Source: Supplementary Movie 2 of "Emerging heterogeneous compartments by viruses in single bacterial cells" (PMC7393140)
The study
The authors use live-cell fluorescence microscopy of E. coli infected by phage lambda to follow phage DNA, a host replication protein and the choice between lysis and lysogeny inside single cells.

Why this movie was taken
It is one example of an infected reporter cell. Strain LZ1557 (dam−, seqA-mKO2, dnaB-mTurquoise2, TetR-mCherry plasmid) was mixed with reporter phage λLZ1576 (tetO array, D-mNeongreen, cI-mKO2) at about 4 phages per bacterium and imaged on an M9-maltose agarose pad at 30 °C, every 10 min. Panels, left to right: Merge; Single DNA/Lysogeny (yellow: SeqA-mKO2 binds methylated, infecting phage DNA; the same colour also reports cI expression, the lysogenic pathway); DnaB (blue: the host helicase); Replicated DNA (red: TetR-mCherry, bound to tetO on phage DNA or free in the cell); Capsid (green: gpD-mNeongreen, the lytic pathway). Grey is phase contrast. Printed clock 0 to 230 min; the scale bar length is not stated for the movie, nor whether display contrast is fixed.

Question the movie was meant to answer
How does each reporter change in level and location over time, and what becomes of the infected cell?

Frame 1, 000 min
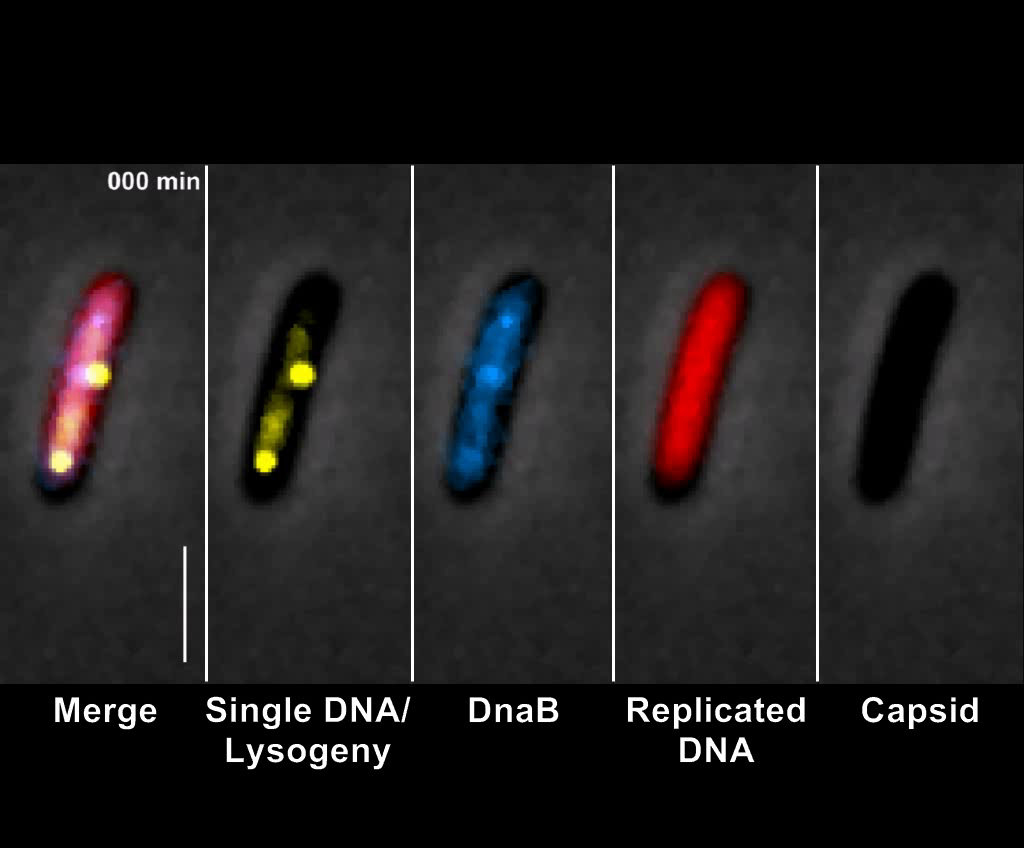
The system is one E. coli cell infected by phage lambda, whose injected genomes must be replicated by borrowed host machinery and then directed into lysis or lysogeny. In lambda generally, phage protein O binds the phage origin and P brings in the host helicase DnaB, which the chromosome also needs. SeqA-mKO2 marks the incoming genomes because they carry methylation that the dam− host cannot make. New strands stay unmethylated, so later copies should be reported by TetR on tetO instead. gpD-mNeongreen reports the lytic program and cI-mKO2 the lysogenic one, so the movie can relate DnaB use to DNA copying and fate.

The cell is early in infection and shows no commitment. Two compact SeqA foci, one near midcell at the cell's edge and one near a pole, indicate at least two phage genomes already inside; the weaker SeqA haze probably lies over the nucleoid. DnaB is spread through the cell with a few brighter spots. One overlaps the polar genome, while another sits beside the midcell genome; these could equally be host replication forks. TetR is evenly distributed, so no phage DNA cluster stands out above the free pool, and no gpD is detectable.

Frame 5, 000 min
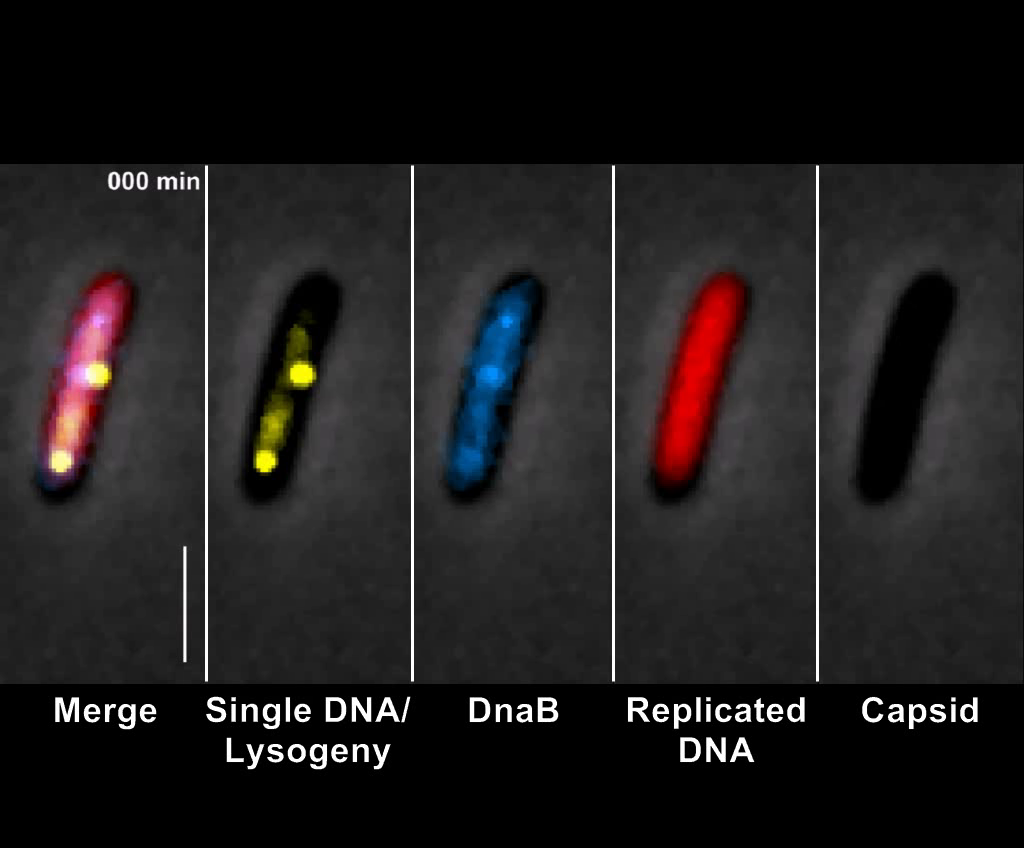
The infected cell has not moved on: the clock still reads 000 min, so this is the same time point shown again and no biological time has passed. Both SeqA-marked phage genomes, the DnaB spots, the even TetR pool and the absence of detectable gpD are exactly as before. The sameness therefore says nothing about whether the genomes are held in place, whether DnaB stays bound at its spots, or whether phage replication has begun. Those questions need the next time point, 10 min later. A DnaB spot that persisted with a SeqA focus, followed by a TetR cluster at the same place, would favour helicase working on phage DNA over a host replication fork.

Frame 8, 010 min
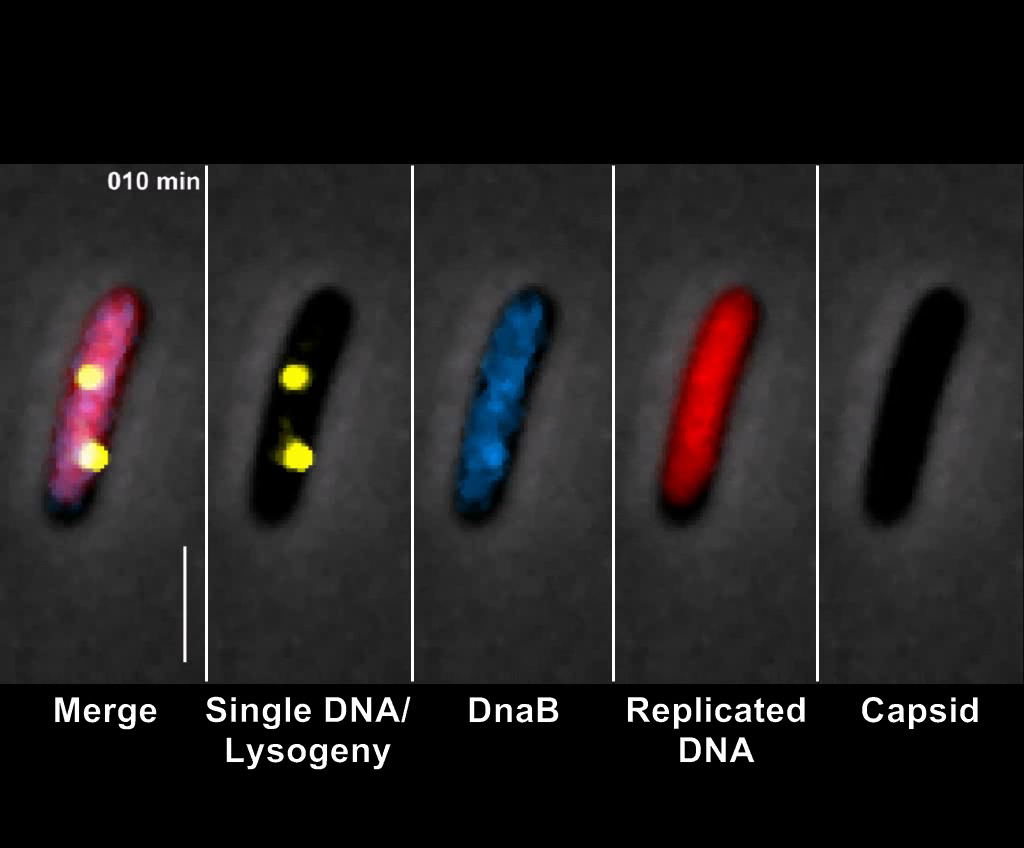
The infected cell still holds two SeqA-marked phage genomes, so their methylated strands persist, but it has not visibly begun building a phage DNA cluster. If these are the same two genomes, both are mobile: the polar one now lies nearer quarter-cell at one edge, and the midcell one has crossed to the opposite edge. The larger focus nearer quarter-cell could contain more bound SeqA or an unresolved second genome. The diffuse SeqA has almost gone, perhaps because methylated phage DNA drew it off the nucleoid. Uninfected cells of this strain keep nearly all their diffuse SeqA over the first 20 min, so bleaching is an unlikely cause, though display scaling could contribute.

DnaB brightens beside the quarter-cell genome and partly overlaps it, consistent with helicase loading there. The other genome has no distinct DnaB spot, so the earlier midcell pairing did not persist and a host fork remains plausible. TetR stays even and gpD undetectable: a few new copies could hide in the free TetR pool, and no fate is evident.

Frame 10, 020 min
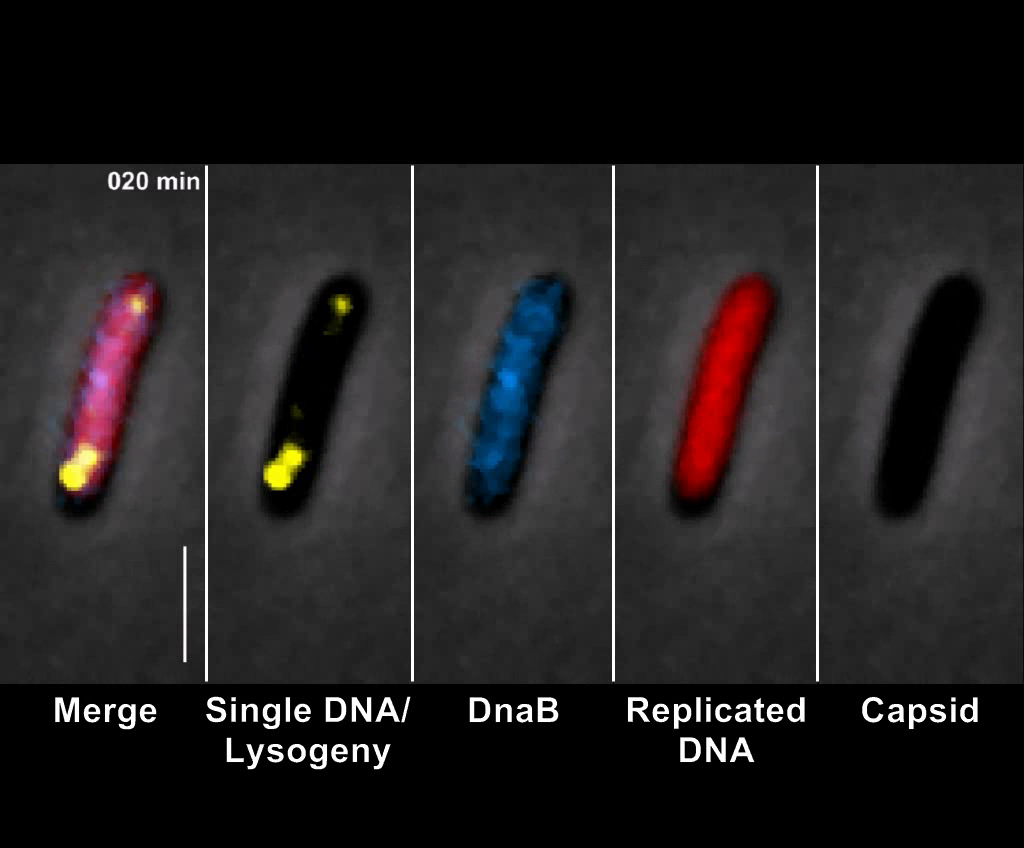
The infected cell's methylated phage DNA can now be told apart as three units, but this alone does not show that replication has begun. SeqA marks two bright foci touching near one pole and a weak one near the opposite pole. Copying a methylated genome in this dam− cell puts one old strand into each daughter, so a single SeqA focus can become two. The touching pair could be such sisters, but could equally be the two earlier genomes brought together. At about four phages per cell, the weak focus may simply be another infecting genome that arrived late or was previously unresolved. Ten minutes is too long to trace which came from which.

DnaB's brightest spot now lies near midcell, away from every SeqA focus, and the strong spot beside the quarter-cell genome has gone. This weakens my earlier reading of helicase loading there; a host fork fits as well. TetR remains even and gpD undetectable, so neither extensive phage copying nor lytic commitment is evident.

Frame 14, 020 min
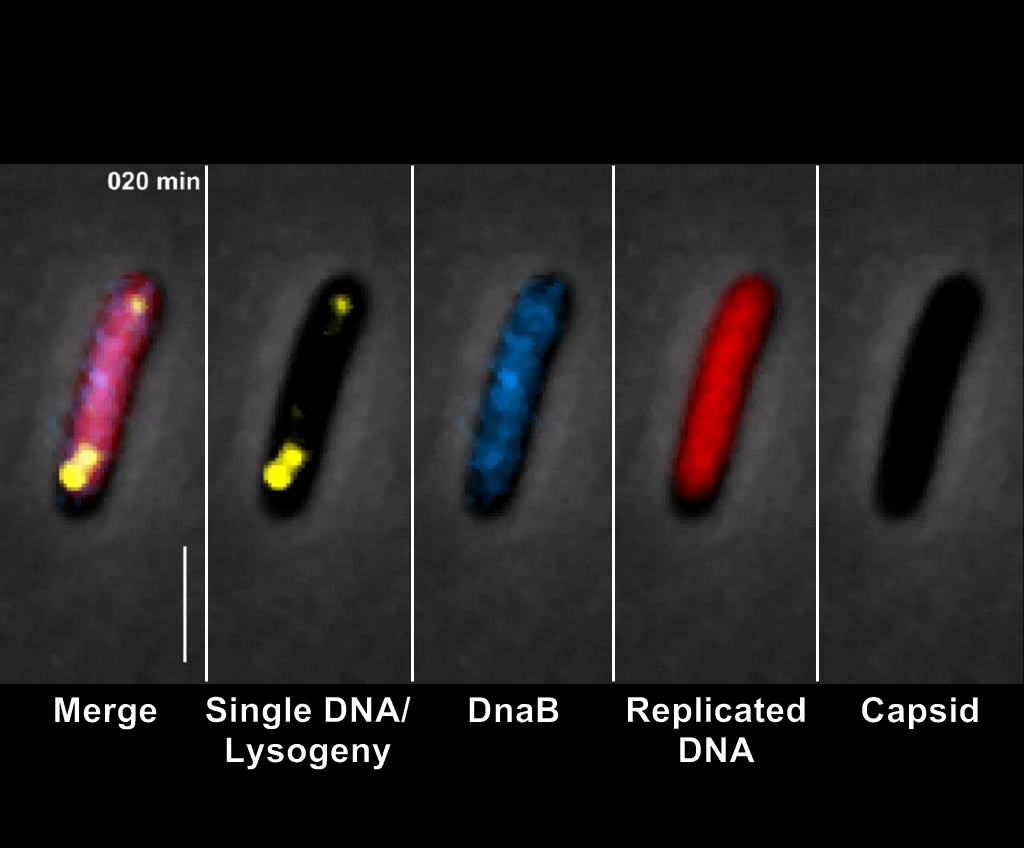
The infected cell has not advanced: the clock still reads 020 min, so this is the same time point and no biological time has passed. The touching SeqA pair near one pole, the weak SeqA focus near the other, the midcell DnaB spot, the even TetR pool and the absence of detectable gpD are all unchanged, which says nothing about how stable any of them is.

Counting SeqA foci is a limited test of replication. Each infecting genome has only two methylated strands, so it can give at most two SeqA foci however often it is copied, and in this reporter system more than two foci are usually read as more than one infecting phage (PMC5300877). Replication would therefore show better as TetR gathering into a cluster, and a DnaB concentration at the same place would support recruitment of host helicase to phage DNA.

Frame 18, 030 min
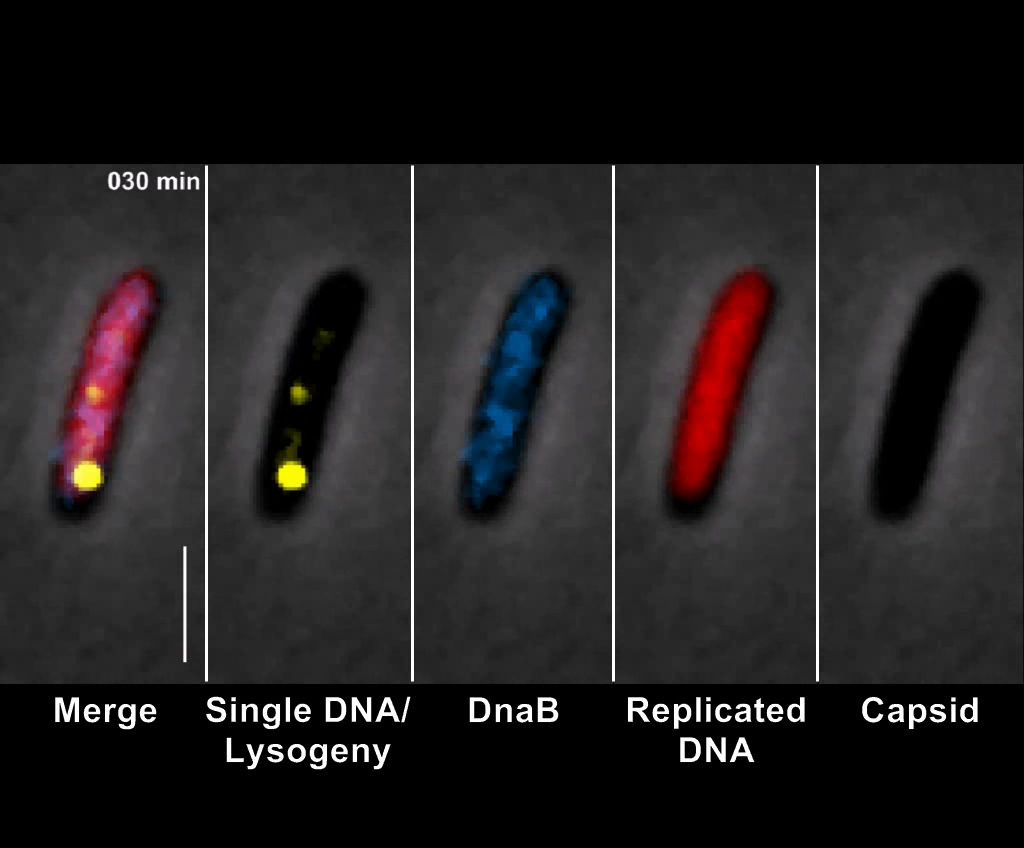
The infected cell's methylated phage genomes are still moving, and the number that can be told apart has fallen. Where SeqA marked a touching pair near one pole, it now marks a single bright round focus. The pair may have drawn closer than the microscope resolves, or one member may have left. A dimmer SeqA focus has appeared near midcell, and the weak polar one has gone, so either could be its source. Going from three foci to two does not support the replicated-sister reading, though it does not exclude copying.

DnaB has lost its midcell maximum and now forms several patches, none matching a SeqA focus, so helicase use by the phage remains unproven. TetR is still even and gpD undetectable. The faint SeqA patches are too weak to call cI expression. They lie in the central zone of the cell, where diffuse SeqA also sits in uninfected cells of this strain, partly in lobes and short of the poles. That suits weak SeqA association with the nucleoid, even though the dam− chromosome is unmethylated.

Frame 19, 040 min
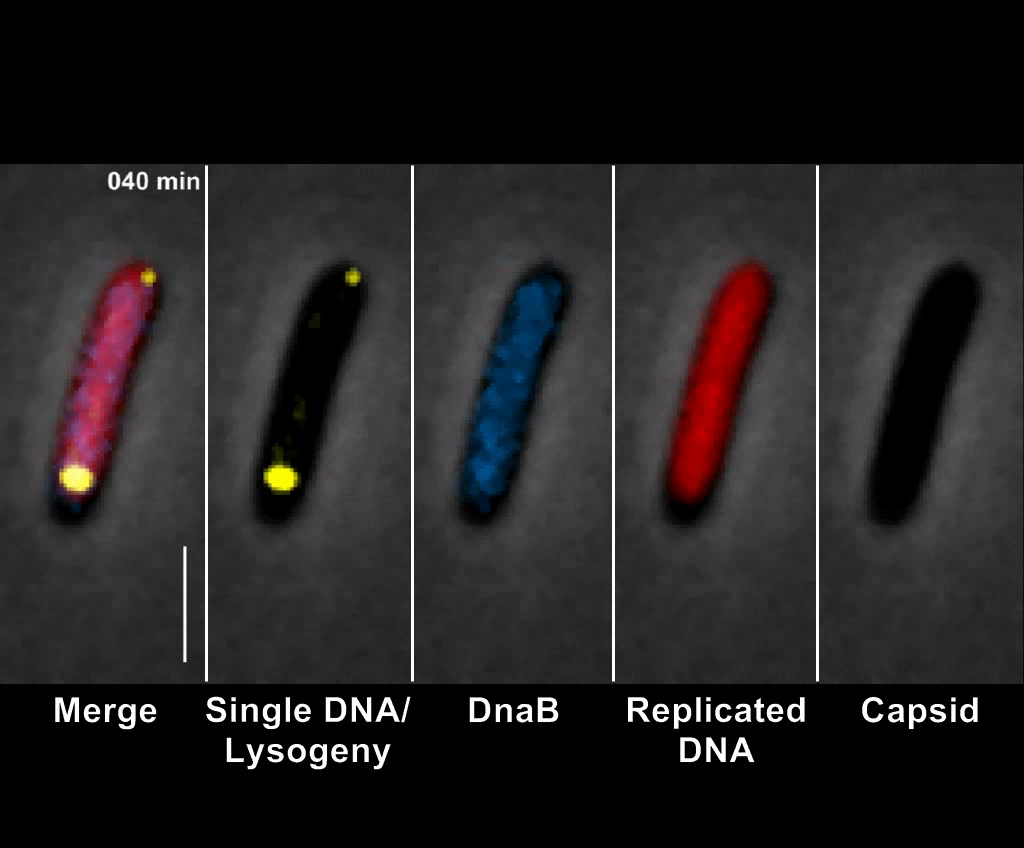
The infected cell keeps most of its SeqA-marked phage DNA in one place, while the fainter genome has moved or been replaced. The bright focus stays near the same pole, as it has since 020 min, and is now slightly wider across the cell. That would fit two or more methylated strands lying too close to separate, either several infecting genomes or sisters of one.

The dim midcell focus has gone, and a similar one sits at the edge of the opposite pole. It could be the same genome after crossing about half the cell, the weak polar genome of 020 min back in focus, or a late injection.

DnaB is more evenly spread, with a modest patch overlapping the bright SeqA focus. Helicase may be loading on that phage DNA, but similar patches lie elsewhere and earlier overlaps did not last. TetR remains even and gpD undetectable, so there is still no visible copy cluster or lytic commitment.

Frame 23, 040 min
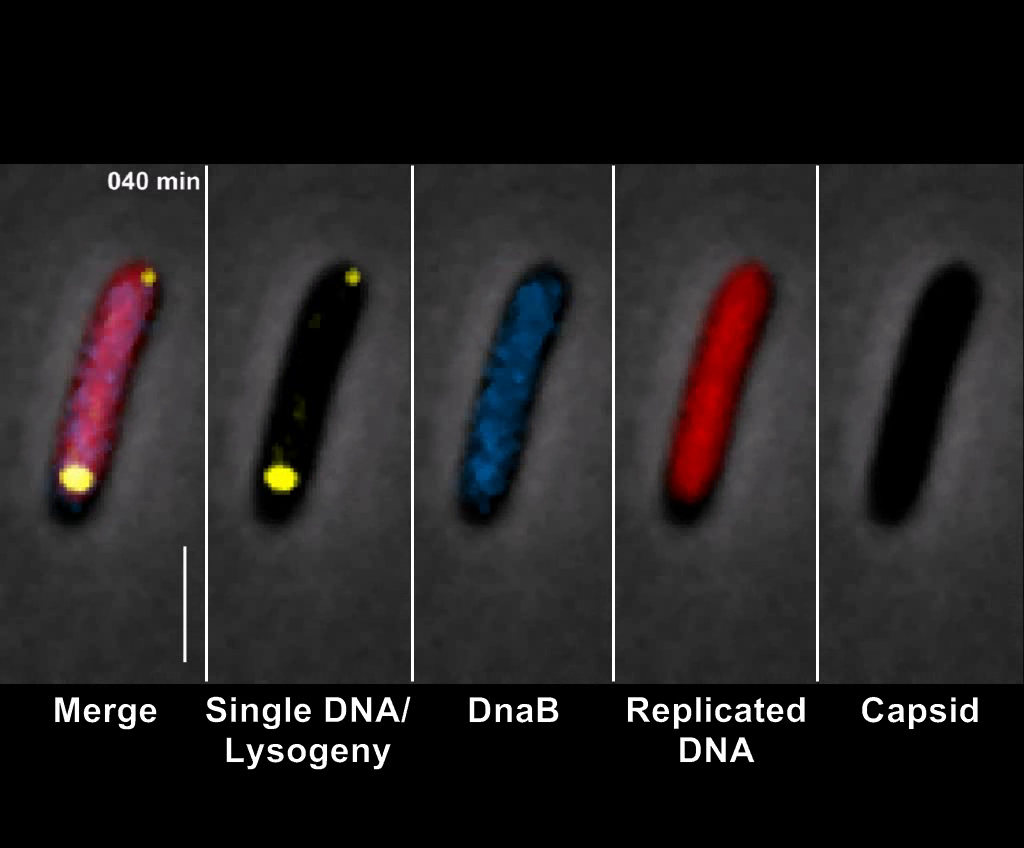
The infected cell has not advanced: the clock still reads 040 min, so this is the same time point. The bright SeqA focus near one pole, the weak one at the opposite pole, the patchy DnaB, the even TetR and the undetectable gpD are all unchanged. That says nothing about whether the phage genomes are anchored or whether helicase stays on them.

My reading of DnaB overlapping the bright SeqA focus still needs caution. TetR reaches the pole with the weak focus but stops short of the other by about a tenth of the cell length, and it has done so since 000 min, so a fixed shift of that channel is likelier than TetR avoiding a pole. DnaB instead ends about equally far from both poles. If SeqA shared the TetR shift, its position relative to DnaB would be wrong by about half a focus width, which could blur a partial overlap but not invent a match across the cell. Helicase loading on phage DNA would be better supported by a DnaB concentration that lasts and is joined by a TetR cluster.

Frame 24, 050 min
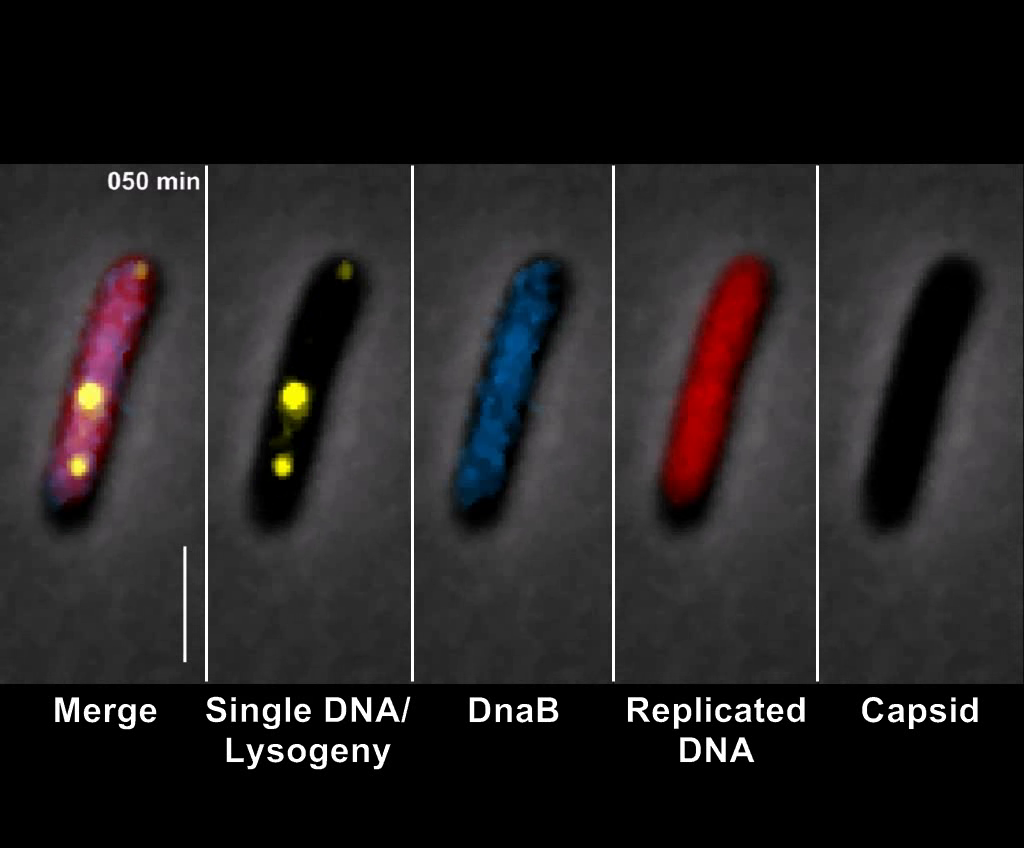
The infected cell's methylated phage DNA has come apart again. The broad SeqA focus near one pole has been replaced by a large one near midcell and a smaller one nearer quarter-cell, with faint SeqA between them. The simplest reading is that the broad focus held at least two methylated units, as suspected at 040 min, and that they separated by about a quarter of the cell length. They could be sister copies or separate infecting genomes. The larger focus may still hold more than one strand. The weak genome stays at the opposite pole, dimmer but in place, so it may be confined there rather than roaming.

DnaB is brightest just beyond the midcell genome on the side of the weak focus, beside that genome rather than on it, so a host fork is as likely as phage recruitment. The cell has lengthened slightly, so growth continues. TetR remains nearly even and gpD undetectable: there is still no clear copy cluster or lytic commitment.

